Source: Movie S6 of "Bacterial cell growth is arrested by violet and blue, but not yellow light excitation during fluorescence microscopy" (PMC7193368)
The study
The authors film live bacteria (Bacillus subtilis, Escherichia coli, Caulobacter crescentus) and compare how the excitation light used in fluorescence microscopy (violet, blue for CFP, green for YFP) and white light alone bear on growth.

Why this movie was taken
It tests a B. subtilis mutant in ytvA, the gene for a blue-light receptor that feeds into the general stress response. The cells also carry a lacO array near the chromosome origin and LacI-CFP, which marks origins, but only bright field images are shown, so no CFP signal is displayed. Cells lie on an agarose pad containing growth medium. Per the caption, each 10 s cycle has a 100 ms exposure to a 445 nm laser, then a bright field image two seconds later. The main text describes the ytvA experiment differently (15 exposures of 1 s, 1 min apart), so the real timing is not certain. One panel, 121 frames, played at 20 frames per second; no clock or scale bar is visible in the frames supplied.

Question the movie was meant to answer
How do the size and shape of cells mutant for this receptor behave over time during repeated blue-light exposure?

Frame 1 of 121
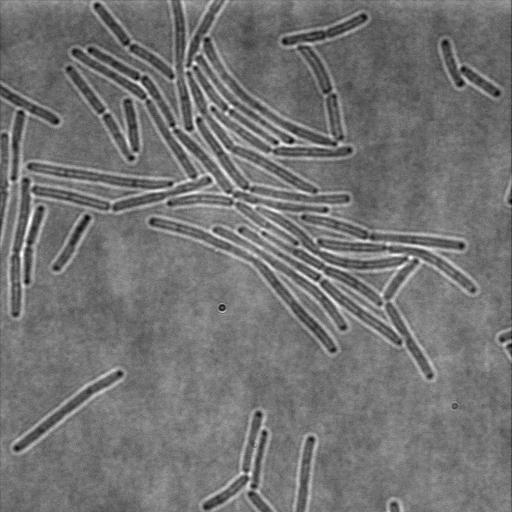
These are Bacillus subtilis rods growing as a single layer on nutrient agarose. Each cell is pressurised by turgor inside a peptidoglycan wall. From other work, it lengthens at nearly constant width by inserting new wall along its sides, then FtsZ directs a septum at mid-cell, and autolysins later split the daughters. YtvA is a flavin-binding LOV photoreceptor that sits in the stressosome; blue light normally acts through it to help release the general stress factor SigB. These cells lack that input, although other stress routes into SigB should remain. The 445 nm light can still excite flavins and porphyrins and generate reactive oxygen, so the experiment asks whether any effect of light on growth needs the receptor or arises without it.

At the start, the population looks intact and recently proliferating: the rods have smooth outlines, even width and uniformly dense interiors, with no ghosts or bulges. Many daughters lie end to end or hinged at a shared pole, and the central microcolony is packed into aligned, gently bowed files, probably bent as growing neighbours pushed on one another. Lengths range from short single cells to long rods, some of which may be unseparated chains whose septa bright field does not resolve. One frame cannot give a growth rate; this is the baseline for length and shape.

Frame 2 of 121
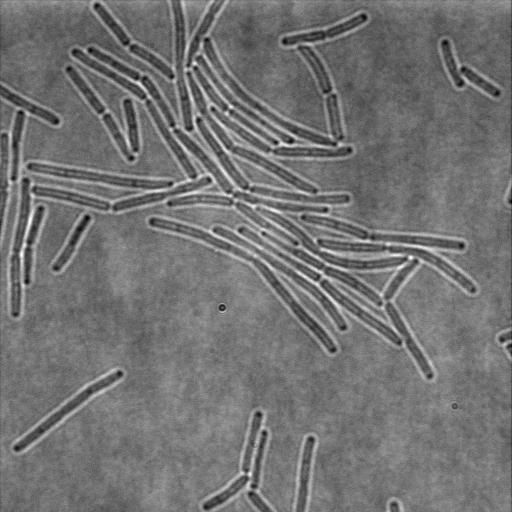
The mutant cells show no change in length, width or outline across this single interval, and no division or separation is apparent. Averaged over about thirty rods, length holds to within roughly 0.05%. A rod doubling every 30 minutes would gain 0.4% in a 10 s cycle, so growth that fast is already absent. That does not yet mean arrest: receptor-positive rods growing on such pads, filmed by the same group under white light or a 514 nm laser, add only about 0.1% per cycle, close to the limit here. If the frames are really a minute apart, even that pace would give about 0.5%, and its absence would point to arrest.

The frames also argue against abrupt envelope failure: no cell has shrunk, bulged or lost its dense cytoplasm, so walls and turgor appear to be holding. Any photochemical damage to flavoproteins, respiration or wall synthesis would probably show as failed elongation over many cycles.

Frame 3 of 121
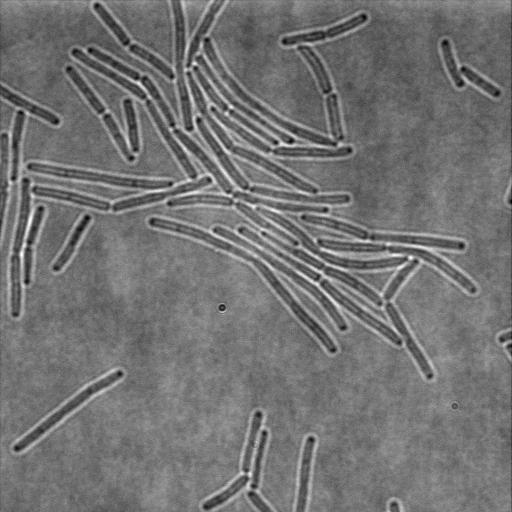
The mutant rods again hold their length, width and arrangement, with no new constriction, daughter separation or loss of dense cytoplasm. The free poles at the microcolony edge and both ends of the long isolated rod stay in place. Packed files are a sensitive gauge, because elongation adds up along cells joined end to end and would push the outer poles outward or bow the files further, yet neither is seen.

Across the rods the average change since the start is still zero to within about 0.05%. With 10 s cycles, that excludes a 30-minute doubling, which would have added nearly 0.8%, but only begins to strain the slower pace of growing rods on such pads, which would add about 0.2%. With one-minute steps that slower pace would give about 1%, so those cells would clearly be stalled. The frames cannot tell light inhibition from a stall already present on the pad.

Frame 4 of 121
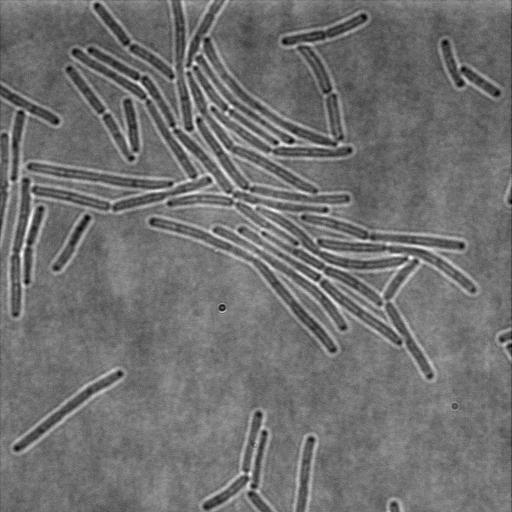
The mutant rods again show no elongation, bending or division. At the microcolony's outer edge, free poles have not advanced, and the short cell bridging two neighbours keeps its angle and both polar contacts. Daughters therefore have not visibly pushed each other apart or swung on their shared poles, as they often do when autolysins cut the last wall linking them. Dense interiors and even widths persist, so the envelope still holds turgor.

Three steps sharpen the argument. Even at 10 s cycles, rods doubling in 30 minutes would be about 1.2% longer, and rods growing at the pace of the paper's growing cells about 0.2–0.3%; the average here remains zero to within about 0.05%. Close frame spacing alone therefore no longer explains the stillness well: growth is probably stalled from the first frames. A stall this early could follow the first light exposures, earlier light while the cells were being found and focused, or a poor start on the pad. It does not show whether losing YtvA matters.

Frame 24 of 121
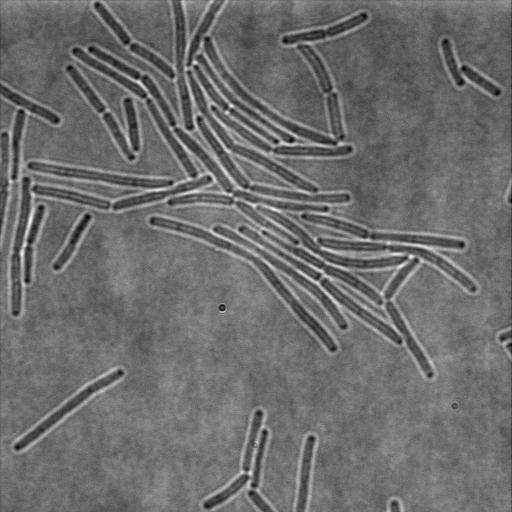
The mutant cells are arrested: over about 200 s at the caption's 10 s cycle, they have not elongated at all. The average rod is unchanged or about 0.2% shorter, and the long isolated rod matches its earlier length. Receptor-positive rods filmed at the same cadence with white light alone, or with a 514 nm laser, gain about 1–2% in this time, so these mutants fall well below the pace that such pads support. One-minute intervals would make the arrest more severe.

The packed files keep their bends and outer poles, and no daughters have newly separated, so wall extension is not pushing the microcolony outward. Dense interiors and unchanged widths suggest that turgor persists without net growth, unlike lysis. Photochemical damage to respiration or biosynthesis could probably do this without YtvA, and receptor-positive rods given the same 445 nm cycles also barely elongate. Cold, poor oxygen or slow recovery on this particular pad could still look the same, because there is no unexposed mutant.

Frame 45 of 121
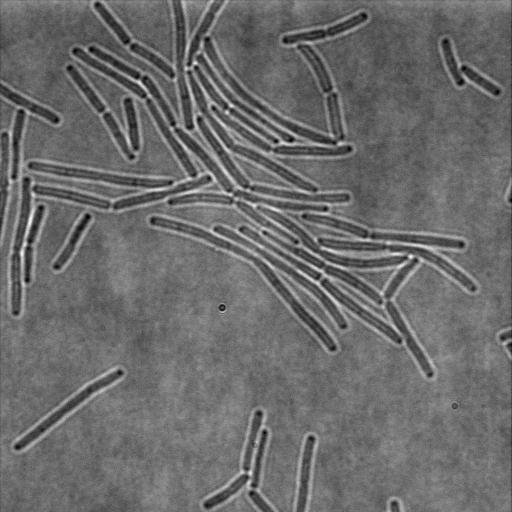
The mutant cells remain arrested, with no recovery. In the 210 s since frame 24, at the caption's timing, rods growing at the pace of the paper's white-light and 514 nm movies would add about 1–2%; these instead end about 0.3–0.5% shorter. The loss is tiny in any one rod but is shared by nearly all, so it may be a first slight slackening of the stretched wall, although a small focus change could add to it. Exposed and packed cells behave alike, which argues against crowding as the main brake.

The daughters still hold their polar contacts and angles, so cell separation has stalled along with elongation. Constant width and dense interiors argue against major turgor loss or uncontrolled wall cutting. Probably the cells have curtailed the energy or precursor supply that wall synthesis needs, though bright field cannot show which. If light caused this, YtvA is not required to sustain it. However, no growth phase preceded the arrest here, so a poor start on the pad remains possible.

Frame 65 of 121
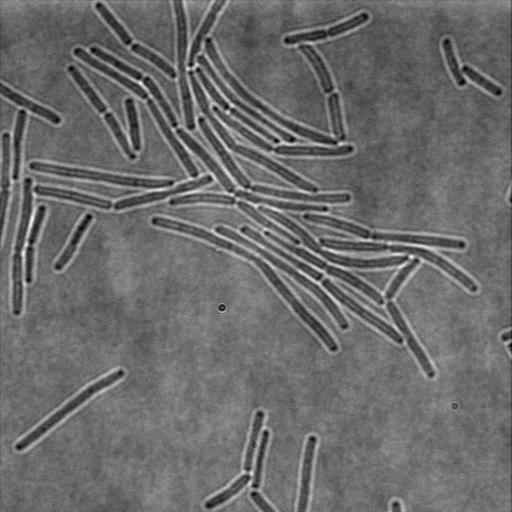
The mutant population stays arrested and is now slowly retracting. By the caption's timing roughly 640 s have passed, enough for rods at the pace of the paper's growing cells to gain about 5–6%; instead the typical rod, including the long isolated one, is about 1% shorter than at the start. The loss is small but runs the same way in almost all cells and has built up steadily, unlike the random jitter between neighbouring frames. One rod in the central microcolony, the short free-ended cell near the upper paired daughters and the end cell of the bent chain have lost nearer 2%. Because turgor stretches the wall, the cells are probably losing a little pressure; a slow focus change could contribute but should not single out particular cells.

Division is also stalled: paired daughters keep their junctions and angles, and no new constriction appears. The shared stop in isolated and packed cells fits a general block, probably in energy supply or biosynthesis, better than a local mechanical one. A stiff wall can preserve the shape of damaged or even dead cells that have not lysed, so bright field cannot distinguish reversible arrest from death.

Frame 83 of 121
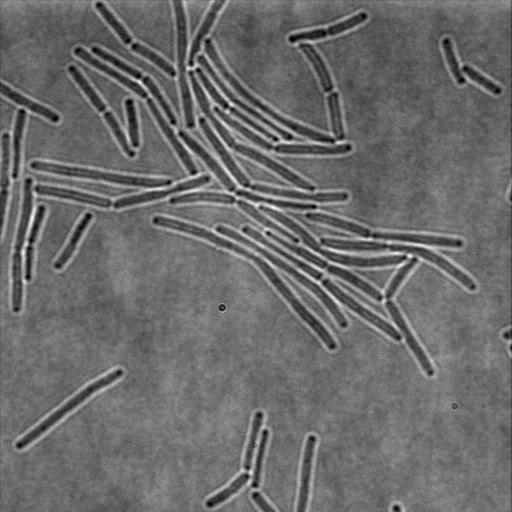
The slow retraction now turns into rapid shrinkage, and individual cells differ sharply. In the central microcolony, one rod has shortened by about 13% since frame 65 and its interior has become darker. The end cell of the bent chain at the colony's edge has lost a similar fraction while the daughter joined to it has barely begun, and the short free-ended cell beside the upper paired daughters has lost about 8%. These cells darken as they shorten. Most other rods have retracted by only about 1–5%, keeping their width and contacts, and none has elongated.

Turgor normally stretches the wall elastically, so these cells are probably losing ions and water: the wall recoils and the retained cytoplasm becomes denser. That differs from lysis, which would leave pale ghosts. Light damage to the membrane or its energization could cause such leakage, without any need for YtvA. A drying pad could also pull water out, but two daughters sharing a pole should dry together, so the uneven response suggests that cells differ in damage or tolerance. Turgor is not being held in every cell.

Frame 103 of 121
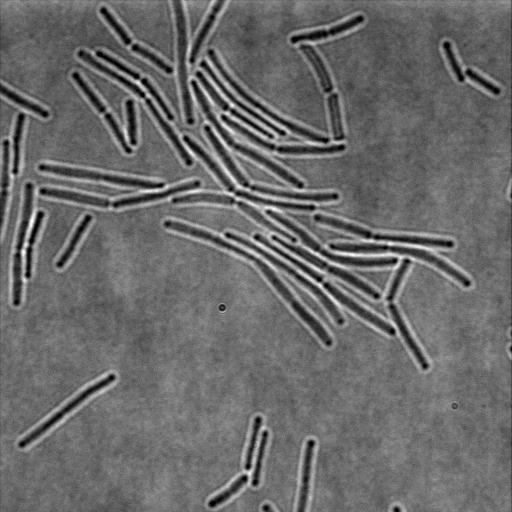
The mutant cells are now losing turgor across nearly the whole population, and arrest has given way to general shrinkage. In about 200 s by the caption, the isolated long rod and a long rod at the colony's flank have each lost about a tenth of their length, and the isolated pair about 15%. Each cell makes most of its contraction within a few minutes, starting at its own moment. Free poles draw back while most junctions between daughters hold, opening small gaps between files. The background specks keep their spacing, so the cells themselves are contracting. The dark profiles of many rods also narrow, by roughly 8%, though rising contrast may exaggerate that. This suits elastic recoil of the wall as ions and water leave, probably through membranes damaged or depolarised by light.

Most interiors have darkened as cytoplasm concentrates, but a few cells, including two in the chain at the colony's edge, stay paler and barely shorten. They may be leaking larger contents, or may have had little turgor left to lose, though none is an empty ghost. Neighbours differ partly in onset time, so their unevenness is weaker evidence against pad drying. YtvA is evidently not needed for this collapse, whatever its trigger: receptor-positive rods given the same 445 nm cycles also stop and later shorten.

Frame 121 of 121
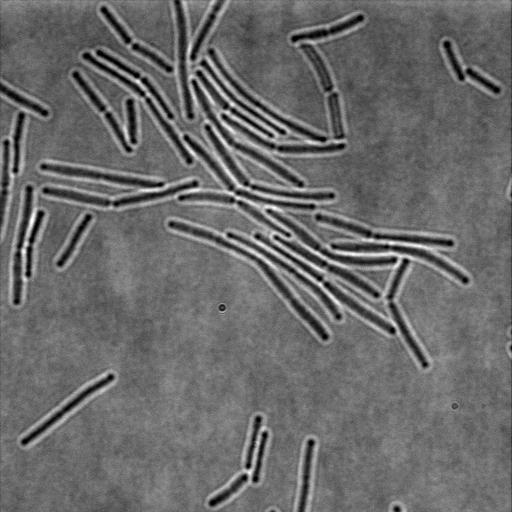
The mutant cells are finishing their collapse one by one: those that shrank early have stopped, while late ones are still catching up. The isolated pair of daughters now holds its length, and so does the central rod that shortened first. The pale, gently curved rod in the middle of the colony loses about a tenth of its length as it darkens, the outermost upper rod about 8%, and the long isolated rod about 4–5% more. A limited shortening that then levels off fits a wall recoiling to its relaxed length once turgor is gone, better than ongoing digestion of the wall. The two pale cells at the colony's edge barely change and have not emptied into ghosts.

Over about 20 minutes by the caption, rods at the pace of the paper's growing cells would have become about 10% longer; these arrested, then contracted without recovering. Photochemical damage to membranes or respiration remains the likely cause, and it would not require YtvA. Receptor-positive rods under the same 445 nm cycles follow a similar course in companion movies, while rods in white light alone keep growing. Without unexposed mutants and matched doses, this movie cannot prove that light was responsible or exclude a smaller YtvA contribution.

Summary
B. subtilis rods grow by adding wall while turgor stretches it; continued elongation therefore needs energy, precursors and an intact membrane. These ytvA mutants cannot sense blue light through YtvA, but 445 nm light can still excite flavins and porphyrins, probably producing damaging oxygen species. Times assume the caption's 10 s cycle. From the very first frames the rods did not elongate or separate. By 10.7 min (frame 65) they had retracted by about 1%, when growing rods in the paper's white-light and 514 nm movies would have gained about 5–6%. By 13.7 min (frame 83), a few cells had shortened by a tenth or more and darkened while most neighbours had lost only a few percent. By 17 min (frame 103) nearly all had contracted, and by 20 min (frame 121) early shrinkers had levelled off. The long isolated rod ended about 14% shorter. Rod shape and most daughter contacts persisted, without bulges or ghosts. This fits elastic wall recoil as turgor falls and cytoplasm concentrates, probably after membrane or respiratory damage. Bright field measures neither turgor nor viability.

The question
The mutant cells did not grow: their lengths stayed nearly constant, crept down by about 1%, then fell, while they remained smooth rods. Frames 1, 3, 45 and 65 show the arrest and slow retraction; 83, 103 and 121 show the shrinkage, staggered among cells and mostly 6–18%, typically 13–16%, with some apparent narrowing. The movie answers clearly how size and shape behaved. Companion movies add that receptor-positive rods under the same 445 nm cycles also fail to elongate and later shorten, while rods in white light alone keep growing. So YtvA is not needed for either arrest or shrinkage, and light is the likely cause. Growth was already absent at the first frames, and there is no unexposed mutant or matched dose, so the movie cannot prove that light was responsible or exclude a smaller YtvA role. The uncertain interval affects rates, not the sequence.

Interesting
First, arrest precedes rapid shrinkage by more than ten minutes, and neighbours, even two daughters sharing a pole, contract at different times. Most cells make the bulk of their contraction within a few minutes, but their midpoints spread over about five. Damage may accumulate to a cell-specific threshold. I am confident of the sequence, less so of the cause, since pad drying could contribute. In other bacteria, 410 nm light damaged membranes at doses that depended on species, and Gram-positive Staphylococcus resisted the lower ones (PMC10101057). Dyes for membrane potential and permeability, with osmotic controls and varied light doses, would test this.

Second, two linked cells at the colony's edge stay pale and shorten by only a few percent, although the cell beside them darkens and contracts early. They may have leaked larger contents, or been compromised from the start with little turgor to lose. The difference is clear, its meaning speculative. Propidium iodide, cytoplasmic protein retention and regrowth in the dark would distinguish these.

Third, shortening levels off in early shrinkers, suggesting that the wall reaches its relaxed length. The final loss could then estimate the axial stretch once borne by turgor. In E. coli, unshocked walls were about 10% longer than after a strong hyperosmotic shock, and detergent shortened them further (PMC8418109). I am moderately confident; hyperosmotic shock or detergent on unexposed cells should give a similar limit if this is right.

